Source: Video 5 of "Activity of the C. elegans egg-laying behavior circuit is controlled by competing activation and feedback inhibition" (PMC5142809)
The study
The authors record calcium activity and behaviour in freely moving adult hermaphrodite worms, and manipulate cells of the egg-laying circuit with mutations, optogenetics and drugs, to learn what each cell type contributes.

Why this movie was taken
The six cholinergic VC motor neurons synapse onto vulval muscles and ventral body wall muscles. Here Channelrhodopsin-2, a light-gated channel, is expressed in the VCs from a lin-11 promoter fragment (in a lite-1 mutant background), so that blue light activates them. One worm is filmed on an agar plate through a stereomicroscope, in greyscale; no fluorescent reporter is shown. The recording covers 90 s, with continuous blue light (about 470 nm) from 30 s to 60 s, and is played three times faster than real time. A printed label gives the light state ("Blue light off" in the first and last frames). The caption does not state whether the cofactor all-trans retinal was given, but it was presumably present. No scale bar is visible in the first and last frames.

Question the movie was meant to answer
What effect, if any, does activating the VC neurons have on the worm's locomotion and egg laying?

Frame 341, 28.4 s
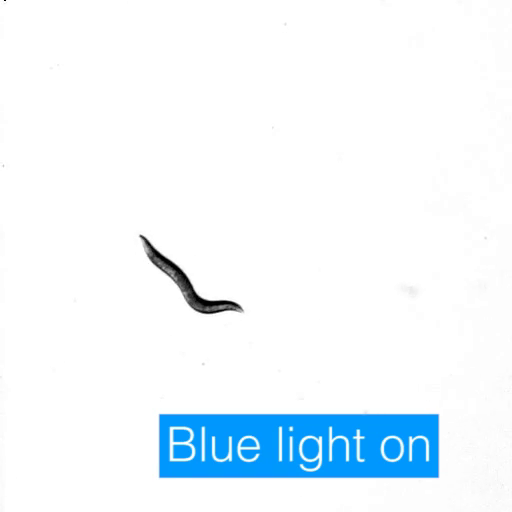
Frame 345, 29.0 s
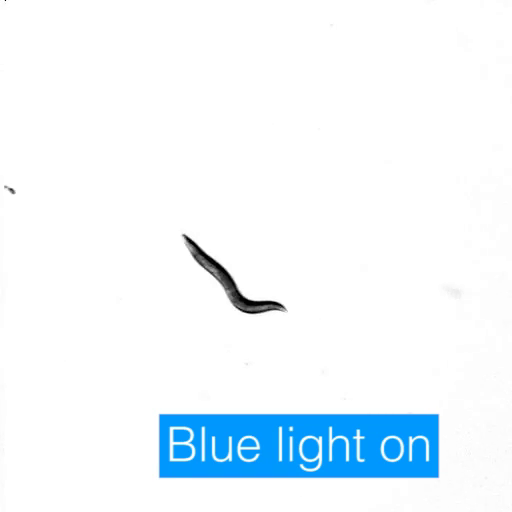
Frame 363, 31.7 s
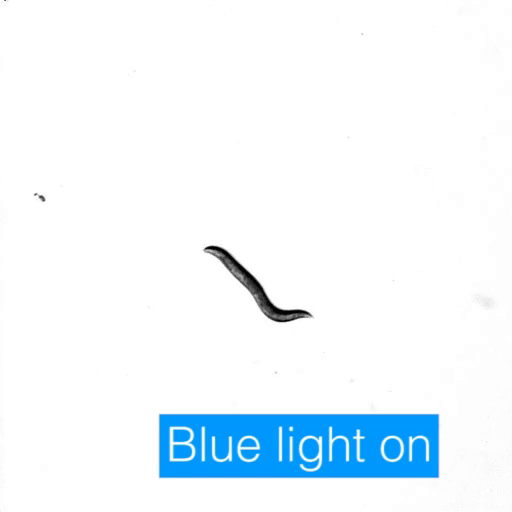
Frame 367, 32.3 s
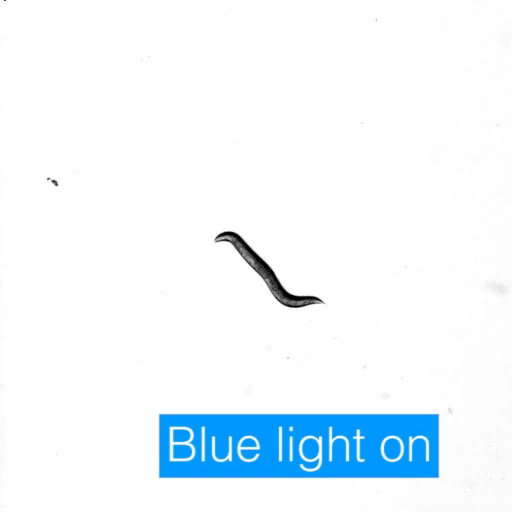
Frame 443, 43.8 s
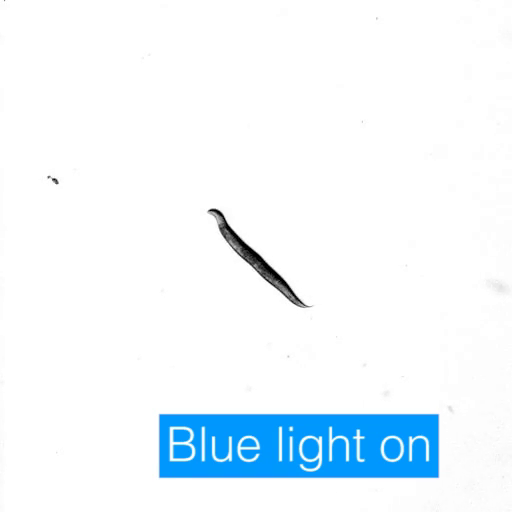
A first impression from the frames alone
VC stimulation coincides with near-complete, reversible arrest of the body wave, with no reversal. Frames: steady forward crawling nearly stops within about 2 s (label time) of light onset. It stays almost stopped throughout illumination and restarts 1-2 s after light-off. The worm creeps forward a little and never backs up. Established knowledge: aversive blue light usually provokes reversals or faster escape, and lite-1 loss reduces this. Inference: arrest without a backing phase looks more like a block of wave generation or propagation than avoidance. This would give an egg-laying motor neuron class an unexpected brake on locomotion.

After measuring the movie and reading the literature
Lighting up egg-laying neurons freezes the worm's mid-body
When light switches on the VC egg-laying motor neurons, one filmed worm halts within about half a second, shortens and straightens while its head still moves now and then, and crawls on after the light goes off, as the source paper itself reports.

One worm carrying Channelrhodopsin-2 in its VC motor neurons crawls steadily in the dark at about 0.22 body lengths per second. When the blue-light label appears, the mid-body all but stops within about half a second. In the last twenty seconds of light it moves at 0.007 body lengths per second, with no new mid-body or tail bend. Stage movement was removed using debris, and no frames repeat. There is no sustained reversal, only a brief small retraction. Waves return over a few seconds after light-off. The observation holds, 1 of 1 worm, with onset faster than stated because the supplied clock is stretched about 1.5-fold in light.

The worm also shortens by about 11% in the first five seconds, at every threshold tried. That favours tonic muscle contraction over a pure block of wave generation. The head still moves, in bouts and more slowly; the tail becomes almost motionless. So "no avoidance" and "brake on locomotion" are fair descriptions, but the mechanism is not settled. No available test blocks VC release or reads muscle calcium. Several measurements do not fit simple ventral contraction: the body straightens, its width does not grow, the tail goes still, and movement restarts while length is still reduced. A network effect, dorsal tone or off-target expression could contribute.

One worm with the channel in HSN does not stop under the same light label. It does shorten, but late and while still active, so late shortening alone is not specific; the abrupt onset is what separates the two.

The paper reports the finding. The movie's caption says paralysis and shortening, and the text describes cessation of locomotion and likens it to muscle activation. Figure 3D-F plots length, bends and eggs for 17 animals with retinal and 18 without. The no-retinal siblings, the first reader's refuting control, keep their length and keep bending. Figure 3C shows slowing at natural egg release, and Figure 7 draws VC acetylcholine onto body-wall muscle. The paper says head and tail stay mobile; in this worm only the head clearly does.

Elsewhere, light-driven cholinergic motor neurons shrink worms reversibly, and overactive ones cause convulsive shrinking.

Verdict: real, and already the movie's published point. The remaining question, from one animal, is why the worm straightens with a still tail; blocking VC transmitter release while imaging dorsal and ventral muscle would answer it.

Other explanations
1. Neural brake on wave generation or propagation without contraction (first reader). For: bends stop behind the neck, body straightens, tail goes still. Against: immediate shortening. About 20% alone; a mixture is possible, and the authors mention receptors on locomotion neurons. Test needed: muscle calcium, not available.
2. Off-target ChR2 from the lin-11 fragment. For: symmetric straightening and still tail exceed the expected ventral central output. Against: authors call it VC-specific; head partly spared. About 12%; expression pattern not shown in the figures opened.
3. Aversion to blue light or heating. Against: lite-1 background; 18 no-retinal animals keep bending; HSN-ChR2 worm does not stop (1 of 1). Below 3%.
4. Camera, tracking or splice artefact. Against: no duplicate frames, four thresholds, debris clump keeps its size from lit to post (20 and 21 px mean). Below 2%. The rate of the dark segments is uncertain (caption 90 s, 600 frames shown), changing the speed ratio at most about twofold.
5. Spontaneous pause. Cannot be excluded from one worm alone; the paper's 17 animals exclude it. Below 1%.

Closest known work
PMC5142809 (opened): same movie, same result and conclusion; adds no-retinal control and 17 animals. What is left as new: only that the tail stops and the body straightens in this one worm.
PMC4731793 (opened, passages): ChR2 in cholinergic motor neurons reversibly shrinks the whole worm; general motor neurons, not VC.
PMC2787625 (opened, passages): acr-2 gain of function causes shrinking convulsions; promoter expression in VA/VB/DA/DB, not VC; genetic.
PMC10081309 (opened, passages): HSN increases speed around egg laying; different cell and sign.
Nagel et al. 2005 (muscle ChR2) is cited by the source; not opened. A later VC paper from the same laboratory was searched for and not found in the index, so it is untested.

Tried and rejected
Post-light wave lag was aliased. Tracking of the residual posterior bend jumped between bends; only the kymograph is used. Threshold 240 failed on Video 4's grey background. Mask area fell about 13% with length, so area is not used as volume. VC calcium against speed in Video 2 was not scored: only mid-body is visible and the view is recentred. My first draft said the head simply kept bending and did not test the tail; a check narrowed this.

